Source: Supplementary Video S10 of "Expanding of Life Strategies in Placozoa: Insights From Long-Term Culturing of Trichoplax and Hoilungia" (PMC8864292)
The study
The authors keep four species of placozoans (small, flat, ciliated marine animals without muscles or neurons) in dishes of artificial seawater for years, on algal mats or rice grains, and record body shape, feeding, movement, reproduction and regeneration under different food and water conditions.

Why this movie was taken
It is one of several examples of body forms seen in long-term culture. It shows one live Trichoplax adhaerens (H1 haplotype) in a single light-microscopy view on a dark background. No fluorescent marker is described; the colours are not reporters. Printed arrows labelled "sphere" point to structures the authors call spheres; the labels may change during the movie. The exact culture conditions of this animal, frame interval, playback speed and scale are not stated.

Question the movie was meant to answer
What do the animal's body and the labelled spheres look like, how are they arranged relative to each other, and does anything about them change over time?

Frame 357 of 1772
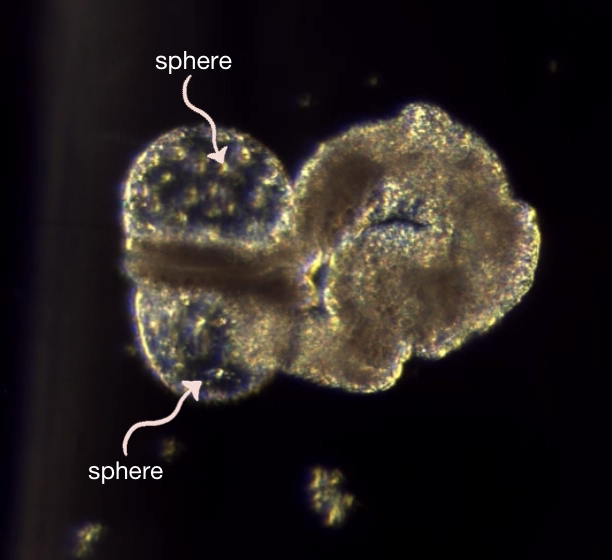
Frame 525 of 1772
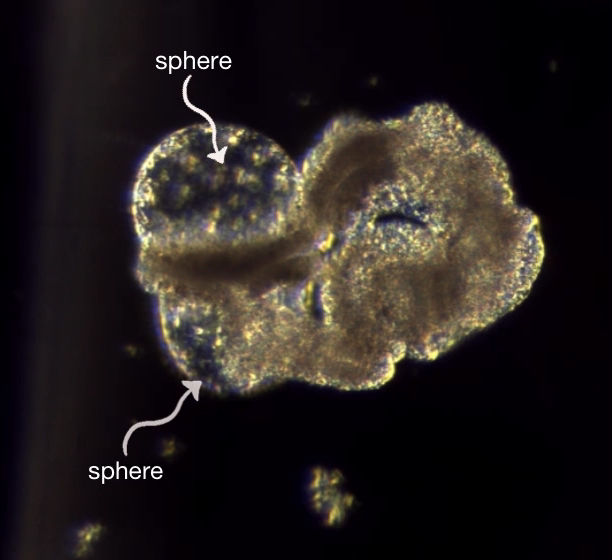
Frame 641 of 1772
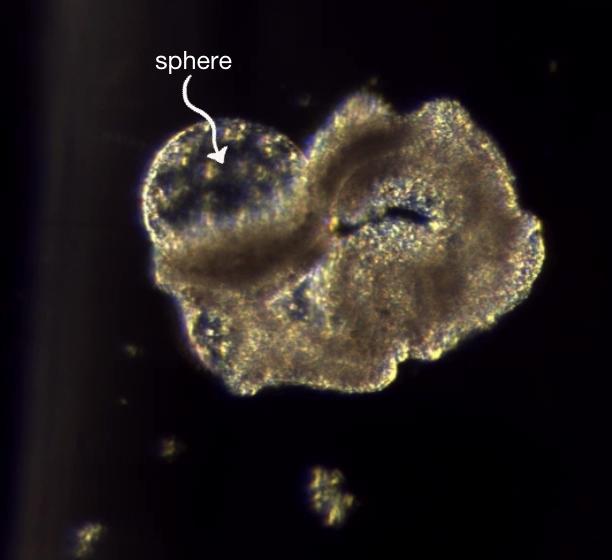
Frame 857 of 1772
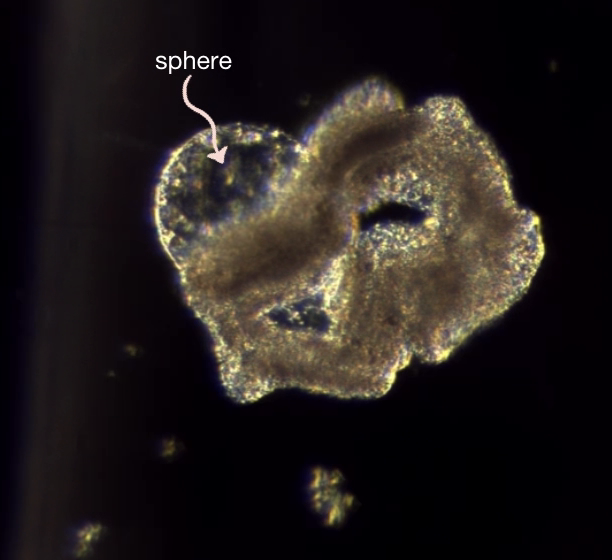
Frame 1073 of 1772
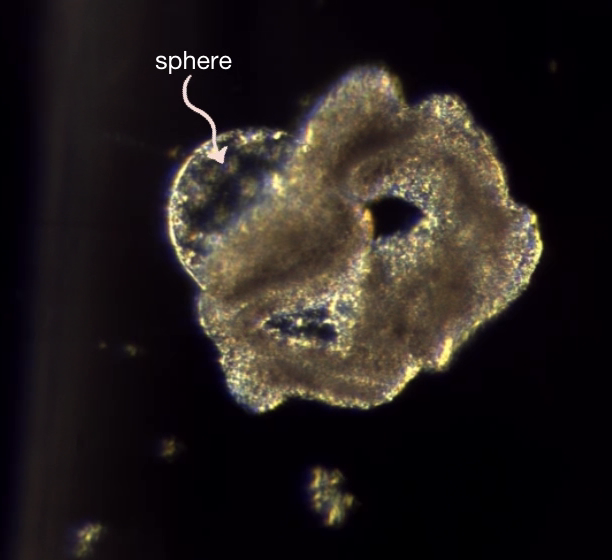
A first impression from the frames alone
The sphere and its dark band turn together by about a quarter turn relative to the far side of the body. At frame 357 the narrow dark band lies across the sphere end, with the upper sphere on one flank. The band tilts by 857 and broadens by 1073 to 1233. It narrows again after 1566 and by 1769 lies roughly perpendicular to its first direction, with the sphere still on the same flank. The far margin meanwhile keeps nearly the same position. If the final dark ridge is the same tissue as the first band, a seemingly separate series of covering, broadening, uncovering and ridge formation becomes one slow rolling and twisting of a sphere-bearing unit. An animal without muscles or neurons would then be turning one body region against another over the whole movie. The identity of band and ridge is inferred.

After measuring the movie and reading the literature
Sphere and folded band turn together
In one filmed placozoan, an animal without muscles or neurons, a hollow ball and the dark fold beside it turned together through roughly a right angle while the far side of the body ended turned only slightly, although what drove the turn was not tested.

Limits first. Whether the final ridge is the first band could be tested only in part, depth is not resolved, and no cause was tested. The large turn is seen in one animal.

This animal is an elongated Trichoplax with hollow dorsal spheres. The first reader proposed that the upper sphere and the dark band beside it turn together by about a quarter turn while the far side hardly moves.

The turn is real. Debris stays fixed to 0.1 px. The sphere's visible outline keeps a radius of 81 to 86 px. Granules near its edge stream around the circle: ring correlation gives 107 deg counterclockwise, good in 48 of 48 steps, and 117 to 121 deg in a sector mostly free of the printed arrow. Granule flow gives 100 deg. The band axis goes from +20 deg to between -75 and -84 deg. Flow in hand-placed band windows sums to 88 deg; band and sphere agree within 2 deg to frame 880, then the band lags by 4 to 12 deg. The far margin is not still: it turns about 12 deg the other way, then back, ending 12 to 20 deg counterclockwise. The lower right body turns 40 deg the other way, with much distortion.

Tracking the ridge back in one chain failed. From the broad stage at 1171, with each segment checked both ways, 35 of 87 points reached frame 304 and 40 of 87 reached 1768. By eye, most of the latter lie in the ridge in the same order, but a right-end cluster does not, the lower stripe was not traced, and survivors of both directions were not counted. Fits to these survivors give only about 69 deg and show strong narrowing. The ridge is probably, in large part, the same tissue, and 'rigid rolling' overstates the case.

In Video 8 the authors label a similar double band 'folded lower layer'. There, sphere and fold turn 26 deg while a neighbouring body patch turns 0.3 deg. In the short Video 11, two spheres turn 3 deg or less. So 1 of 2 testable movies shows a smaller repeat, and none shows a quarter turn.

My reading is that a sphere-bearing lobe swings while its fold opens and closes. Rolling out of plane, and a ciliary or contractile drive, are inferred; passive movement is not excluded.

The source caption mentions only two dorsal spheres, and the two sphere figures opened show static forms. Rotation in place and peptide-induced folding and writhing are known. This is a measured new case of a known kind of deformation.

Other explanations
1. Different tissue forms much of the last ridge (20%). For: the long chain failed; 47 of 87 seeds are lost forward and 52 of 87 backward; the right-end cluster is stranded. Against: segment-checked survivors keep their order.
2. Whole-animal rotation or camera motion (2%). Against: debris fixed to 0.1 px; far margin net -12 to -20 deg; lower right turns the other way.
3. Sphere rolls independently of the band (7%). For: the band lags by up to 12 deg after frame 880. Against: rates agree to 2 deg before that.
4. Tracking pulled by the static printed arrow (3%). Against: the sector mostly free of the arrow gives a larger turn.
5. Passive movement by water flow or elastic unfolding, rather than active turning. Untested and not excluded; still debris argues only against strong flow near the dish floor.

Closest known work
Nearest opened: PMC5612019 (keyword passages): Trichoplax rotate in place, ruffle edges and change shape; SIFGamide causes furrows, partial detachment, folding and writhing. Same kind of whole-sheet deformation. What is left as new: a measured turn of a sphere with its fold relative to other body regions, in one animal, without an added peptide being described.
PMC8864292 (opened): the same spheres and 'folded lower layer'; no motion described in what was read.
PMC11751234 (opened, keyword passages): long-term cultures; the passages returned do not describe sphere turning.
PMC10089153 (search abstract only, not opened): order of collective locomotion in relation to size in Trichoplax.
Work on placozoan folding by ciliary walking is recalled from memory only; 6 searches did not return it.

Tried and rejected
Single long tracking back from the ridge: failed, median error 18 px; replaced by segment-checked tracking from the middle frame. Dark-tissue segmentation: not used between about 1171 and 1477 because it jumped to the upper dark patch. Whole-body ellipse axis: not used, because shape change and the printed label and arrow affect it. Similarity fit to surviving band points (about 69 deg): reported as contrary; it is biased by strong narrowing and stranded points. Rigid rotation of the far body: rejected because of its reversal and residual. First unchecked chain of 303 seeds was used only for regional fits, as surviving correlation alone did not exclude drag at occluding edges.

